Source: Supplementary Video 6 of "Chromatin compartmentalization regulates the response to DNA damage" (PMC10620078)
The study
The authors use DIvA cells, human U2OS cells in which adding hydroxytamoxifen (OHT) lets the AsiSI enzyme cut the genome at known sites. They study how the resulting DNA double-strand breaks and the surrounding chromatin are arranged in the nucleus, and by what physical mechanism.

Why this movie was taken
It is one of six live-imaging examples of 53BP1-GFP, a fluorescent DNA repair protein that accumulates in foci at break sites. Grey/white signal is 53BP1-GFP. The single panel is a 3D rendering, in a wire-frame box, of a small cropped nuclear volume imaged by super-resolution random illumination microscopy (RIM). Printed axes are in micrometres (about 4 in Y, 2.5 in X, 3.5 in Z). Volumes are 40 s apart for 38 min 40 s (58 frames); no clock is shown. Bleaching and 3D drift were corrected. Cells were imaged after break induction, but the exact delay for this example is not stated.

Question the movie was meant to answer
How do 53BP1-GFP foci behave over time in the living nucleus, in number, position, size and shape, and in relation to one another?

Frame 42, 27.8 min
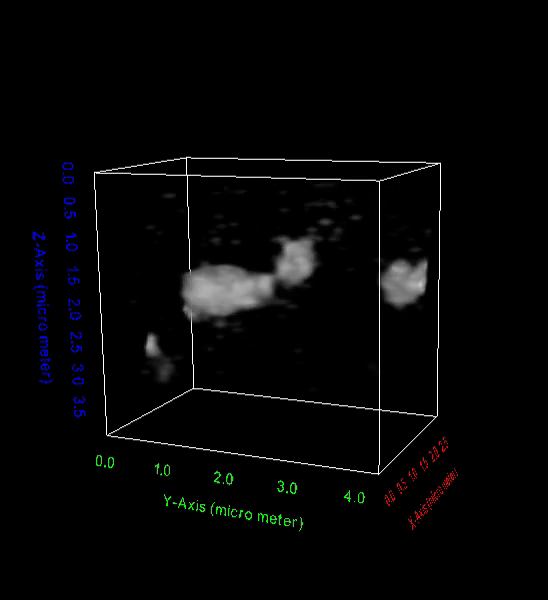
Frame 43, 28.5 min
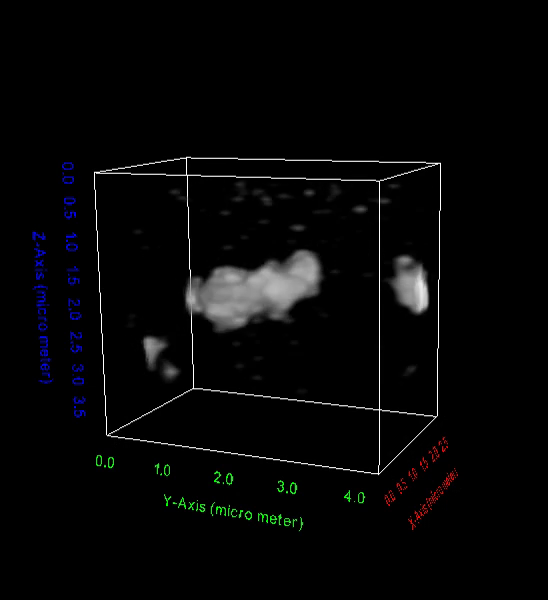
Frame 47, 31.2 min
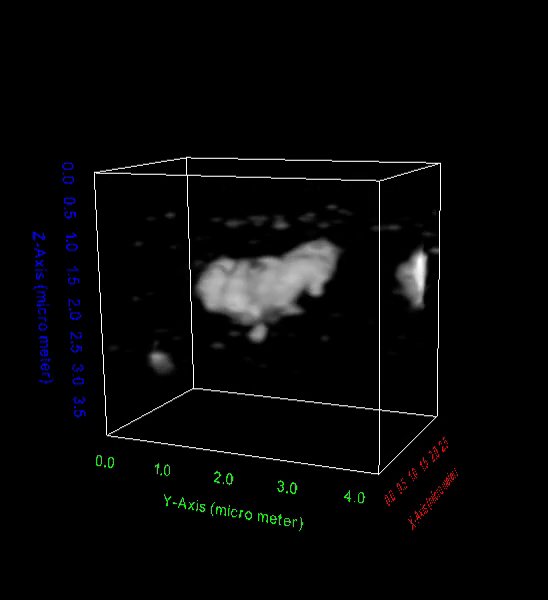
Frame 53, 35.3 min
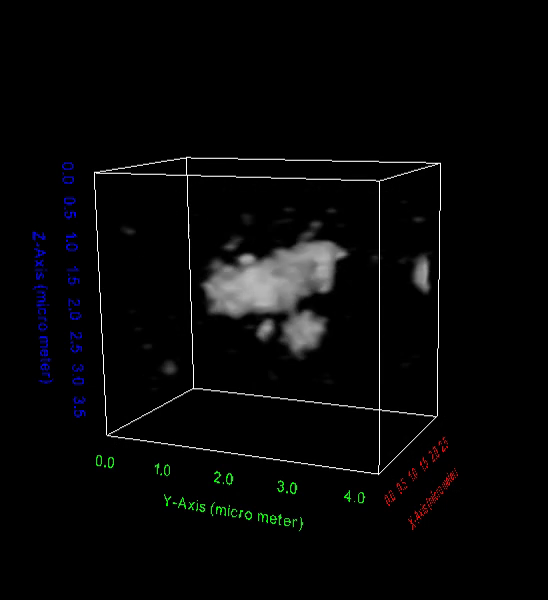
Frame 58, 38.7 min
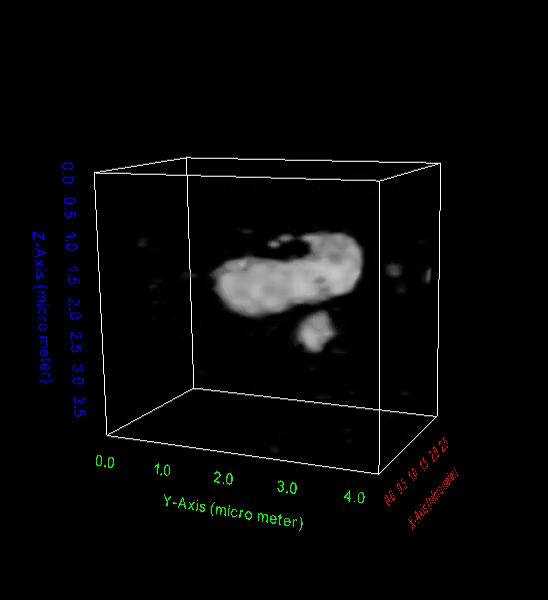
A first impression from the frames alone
Fast bridging then stalled rounding: two-timescale, arrested coalescence of damaged domains. Seen: a clear gap (26.5 min) becomes a thin, dim neck (27.1-27.8) and then a broad junction in one 40 s step (28.5). The body then stays elongated, about 2.2-2.5 µm long, for 10 min, with a notch reopening near the junction (31.9, 33.2). Inference: in a simple viscous droplet, neck growth and rounding are set by the same viscosity, surface tension and size, so a neck that widens this fast should be followed by visible rounding. The mismatch suggests a sticky 53BP1 surface or bridge forming quickly while the chromatin inside each domain resists mixing, that is, arrested coalescence. Caveat: signal rises by about a quarter at joining, so exposure of an existing connection by movement in depth could mimic the fast step.

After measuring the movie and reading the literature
Joined DNA-repair foci stay elongated after touching
In one event, two clusters of the repair protein 53BP1 became broadly joined within about 40 seconds and then stayed elongated for ten minutes; the source paper already reports that such clusters often fail to round up, and the sudden joining was not repeated in the one other pair that could be measured.

53BP1 marks chromatin around DNA breaks, and marked domains can join. The reader proposed that one pair bridged fast but then failed to round up, hinting at a sticky surface over stiff chromatin. Two tests matter first. The mechanism needs uncropped volumes and mixing experiments, which a rendered movie cannot supply. The fast step needs to repeat, and in the one other pair I could measure it did not.

What is seen, in one event: a gap at frame 40, a neck of 0.25 then 0.09 µm, then 0.53 µm at frame 43, staying near 0.55-0.65 µm (three thresholds; a check, second method). The neck thinned once before broadening. Elongation then persists, with a change of -0.012 ± 0.026 per 600 s in normalised aspect ratio. The paper's relaxation rate would predict near-rounding for this size, although its fit allows a plateau. A notch shows at frame 48, but reopening is not secure.

The comparison of two speeds is weak. The partner appears at frame 39 and expands roughly tenfold by frame 44; pair signal rises 24% at joining and about 60% by frame 47. Material is arriving or coming into view in the same frames. Crop entry is plausible because another body is cut by the box face, but shared drift is only weakly supported, so growth is equally possible. A neck of this size is also within an order-of-magnitude estimate for slow fusion at the paper's own capillary velocity.

Elsewhere, Video 5's pair widened gradually, 0.13 to 0.48 µm over frames 30-34, then held near 0.5 µm to frame 39 with little rounding, 0.51 to 0.45. A stalled neck therefore appears in two of two measured pairs, a sudden neck in one of two. Video 3 shows a pair with a cleft lasting about 9 min, but its low, noisy aspect ratio cannot count as failure to round. Video 4 could not be measured.

The source paper states that most such fusions are slow and do not end round, citing Videos 3-6, and plots relaxing and non-relaxing events, attributing this to chromatin-bridged phase separation. Related modelling describes chromatin-hindered or arrested merging, and a review warns that clustering can pass for fusion.

Conclusion: non-rounding is real here and already in the source paper; the two-speed claim is unsupported beyond one event.

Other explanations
1. True two-timescale arrested coalescence (the reader's reading), 0.07.
For: neck plateau almost at once and no rounding in this one event.
Against: Video 5's pair widened gradually over about 3 min before its plateau (0 of 1 repeat); the neck here first thinned; mass grew. A square-root-of-time neck at the paper's slow capillary velocity already gives about 0.42 µm in 40 s and 0.59 µm in 80 s (unit prefactor, order of magnitude), so 0.5 µm needs no second fast process.

2. Ordinary viscous fusion with one relaxation time, 0.05.
For: neck size fits.
Against: rounding absent, though arriving material could hide some.

3. Touching or overlapping domains that never merged, 0.2; not separable from the lead explanation.
For: one viewing direction; Video 3 shows close contact with a dark cleft for about 9 min.
Against: bright saddle here, mostly 0.76-0.94.

4. New 53BP1 recruitment bridging existing chromatin, included within the 0.6 above.
For: +60% signal.
Against: crop entry predicts the same.

5. Display gain or bleach correction, 0.03.
Against: the right-hand neighbour did not brighten in step (174, 191, 200, 170, 189 thousand, frames 42-46). It is itself leaving the crop, so the control is imperfect.

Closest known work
PMC10620078 (source; passages and figures opened), nearest: same movie cited, failure to round and aspect-ratio kinetics reported. Left as new: only the neck trace, in two events, which disagree on the fast step.

PMC9602295 (passages opened): review; clustering and real fusion often cannot be distinguished by conventional microscopy. Same limit here.

PMC12461648 (passages opened): amorphous, shape-changing 53BP1 foci with subcompartments. Same irregular shapes; no fusion kinetics in passages read.

PMC8613291 (passages opened): simulated nucleoli; dumbbell transition state, chromatin hinders coalescence, neck exponent 0.51. Same geometry, different body, simulation.

PMC11788481 (passages opened): simulated kinetic arrest of condensate merging. No chromatin in the passages read.

PMC8514506 (passages opened): in vitro viscoelastic droplets, two shear relaxation times. Related physics, not 53BP1.

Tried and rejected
- Repeat of the fast neck: came out against it in Video 5 (gradual).
- Video 3 as an example of non-rounding: withdrawn. Its normalised aspect ratio is 0.06-0.26 after contact, with a cleft inside, changing position and signal falling by about half.
- Video 4 neck: failed in checks (pair not segmented cleanly); no count taken.
- First Video 5 neck measurement failed on a box line; replaced by a check, where parts of the pair touch the analysis window edge.
- Shared in-plane drift: only weakly supported, r = 0.19-0.48.
- Display gain: not supported.
- Repeated frames: none, smallest frame-to-frame difference 0.54 grey levels.
- Reopening by saddle brightness: not established.
- Main frames 54-55 in a check mis-split; discarded.
- Lubricated droplet-neck formula outside its range; discarded.

